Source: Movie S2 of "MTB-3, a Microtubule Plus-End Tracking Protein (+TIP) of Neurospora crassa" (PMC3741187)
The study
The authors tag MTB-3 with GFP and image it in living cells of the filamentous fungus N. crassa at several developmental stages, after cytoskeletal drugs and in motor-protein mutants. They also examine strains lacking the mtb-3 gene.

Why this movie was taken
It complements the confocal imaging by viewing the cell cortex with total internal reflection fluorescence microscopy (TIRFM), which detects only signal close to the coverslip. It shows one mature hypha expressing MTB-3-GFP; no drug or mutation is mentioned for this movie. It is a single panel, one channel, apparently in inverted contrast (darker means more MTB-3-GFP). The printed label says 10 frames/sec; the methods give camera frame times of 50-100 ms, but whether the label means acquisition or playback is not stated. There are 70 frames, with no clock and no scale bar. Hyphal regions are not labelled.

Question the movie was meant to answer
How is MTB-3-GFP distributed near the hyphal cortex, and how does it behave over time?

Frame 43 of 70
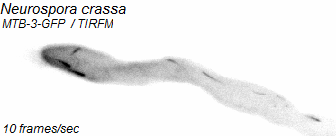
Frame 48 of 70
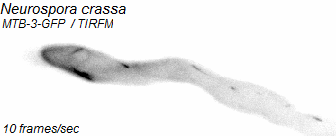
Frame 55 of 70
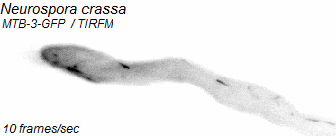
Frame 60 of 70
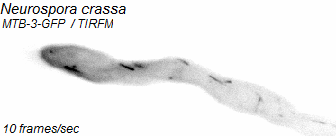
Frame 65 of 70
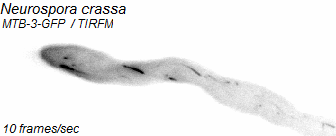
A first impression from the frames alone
MTB-3 decoration looks longest and densest on slow or paused ends, and thinner on fast ones. In the frames, the neck streak is dense while nearly stationary (48-55). It becomes a long, almost evenly decorated bar while it grows slowly (56-62). A rear-hyphal comet lengthens and darkens as it stops near the flank (about 52-56), whereas another thins as it speeds up (44-48). Established EB1 behaviour predicts the opposite: comet length rises with growth speed, and paused ends lose EB1. Inference: lattice maturation may be slowed at obstructed ends, MTB-3 may bind some lattice more stably, or several ends may be bundled. Changing depth in the evanescent field could produce part of the effect.

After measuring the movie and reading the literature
Slow fungal EB1 comets: no proven length rule
In one fungal hypha, slower filament ends carrying an EB1-like protein tend to look darker and, by one brightness-dependent measure, longer, but a second measure shows no link and the movie cannot tell a real effect from changing depth or overlap.

The decisive tests, depth correction and tubulin co-imaging, cannot be run on this movie, and the one depth proxy I tried, comet width, gave no support for depth. The cause therefore stays open.

EB1-family proteins mark freshly added microtubule, so a faster end should carry a longer comet. The first reader thought MTB-3 here does the reverse. Of the three named streaks, one fits cleanly. The rear comet goes from 4-7 px at about 4.7 px/frame to as much as 12 px at about 1.6 px/frame, and darkens; but it enters as a faint spot and sharpens, as an end nearing the glass would. The neck streak goes the other way for length: 7-9 px while still, 17-21 px once its rearward end advances. It is clipped and overlapped by a diffuse neighbour. The third comet had lost over a third of its contrast before it sped up. A rearward comet in frames 58-70 is fast, long and dark together.

Across 11 isolated tracks the measures disagree. Half-maximum length is unrelated to speed (rho -0.07, interval -0.43 to 0.29). But peak contrast falls with speed within tracks (-0.36, -0.54 to -0.05), threshold length falls between tracks (-0.68, p=0.02), and 5 of 7 longer tracks lean negative for both peak and threshold length. These favour the first reader. My injected-comet control tested threshold length only, and its inverse case gave -0.71, close to the real between-track value. Because injected comets shared one amplitude whereas real slow comets are brighter, a brightness-dependent threshold could give the same value; half-maximum length, less tied to brightness, has no control. A modest inverse relation, or a modest normal one, is thus not excluded. The dynactin mutant showed no inverse trend in 90 tracks, a different strain and microscope.

The paper uses this movie to show two-way movement. Figure 2D-G is the same tip and implies about 0.5 s per frame. Table 2 already reports length uncoupled from speed between strains. In mammalian cells length scales with growth rate but reflects the preceding seconds, so a just-slowed end may look too long.

I put depth, brightness-dependent length, clipping and overlap at about 50%, as inference. Seen: some slow ends are darker. Untested: why. What could be new is narrow: one streak in one hypha, loaded while still for about 4 s, which an oblique end, a bundle or true retention could each produce.

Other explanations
Shares below are not exclusive.
1) Real inverse relation in this hypha, cause unknown (about 20%): FOR 5 of 7 tracks and between-track threshold length -0.68; AGAINST neck streak, fast-long-dark comet, half-maximum length -0.07, absent in ro-3.
2) Slowed lattice maturation or retention at obstructed ends (about 10%): FOR neck blob stays near-saturated while still for 8 frames (about 4 s if 0.5 s/frame), against a ~2 s EB3 decoration time in human cells; AGAINST one case, clipped, and it is short while still. No test of mechanism.
3) Bundled or several ends at the neck (about 45% as a contributor): FOR width 3.3-4.4 px in frames 48-60 versus 2.8 px in 66-68, and a visible neighbour in 59-64; AGAINST clipping widens it, no tubulin channel.
4) Bodily sliding adding to speed (about 20% for the fast phases): FOR 4-5 px/frame against about 1.5 px/frame in the slow phases, and the paper mentions microtubule motility; AGAINST no lattice mark to test it.
5) Bleaching or display drift: small; frame mean 235.5->238.6.

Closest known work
Nearest opened: PMC3741187 (source; passages, Figs 2 and 4, Table 2): same protein and movie; length uncoupled from speed between strains, not within one hypha. PMC8606533 (opened, passages): EB3 length follows growth speed in PRECEDING intervals, decoration about 2 s, so a just-slowed end may briefly stay long. PMC13322201 (opened, passages): EB1 comet length scales linearly with growth rate in epithelial cells. PMC7018511 (opened, passages): slower GTP hydrolysis lengthens EB3 comets at matched speed in vitro. PMC6035287 (opened, passages): ends stalled at barriers with EB3 undergo catastrophe more often. PMC4154291 and PMC4502552: abstracts only. Left as new: at most a within-hypha brightness-speed trend of unknown cause, and one stationary loaded streak.

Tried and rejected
All tracks together, apex included, gave negative rho (threshold length -0.35; half-maximum length -0.225, p=0.001, or -0.22, p=0.002, in unsaturated windows; windows treated as independent); dropped because track 0 merges several saturated apical objects, but these results run against my reading. Isolated tracks were chosen by me after seeing them. Transverse width as a depth gauge gave no support. ro-3 speed-length was null. Pixel size could not be fixed, so no um/s are claimed. Visible tip edge moved at most 2 px. Searches for EB comets at stalled ends or fungal length-speed work gave no direct precedent in the titles returned.

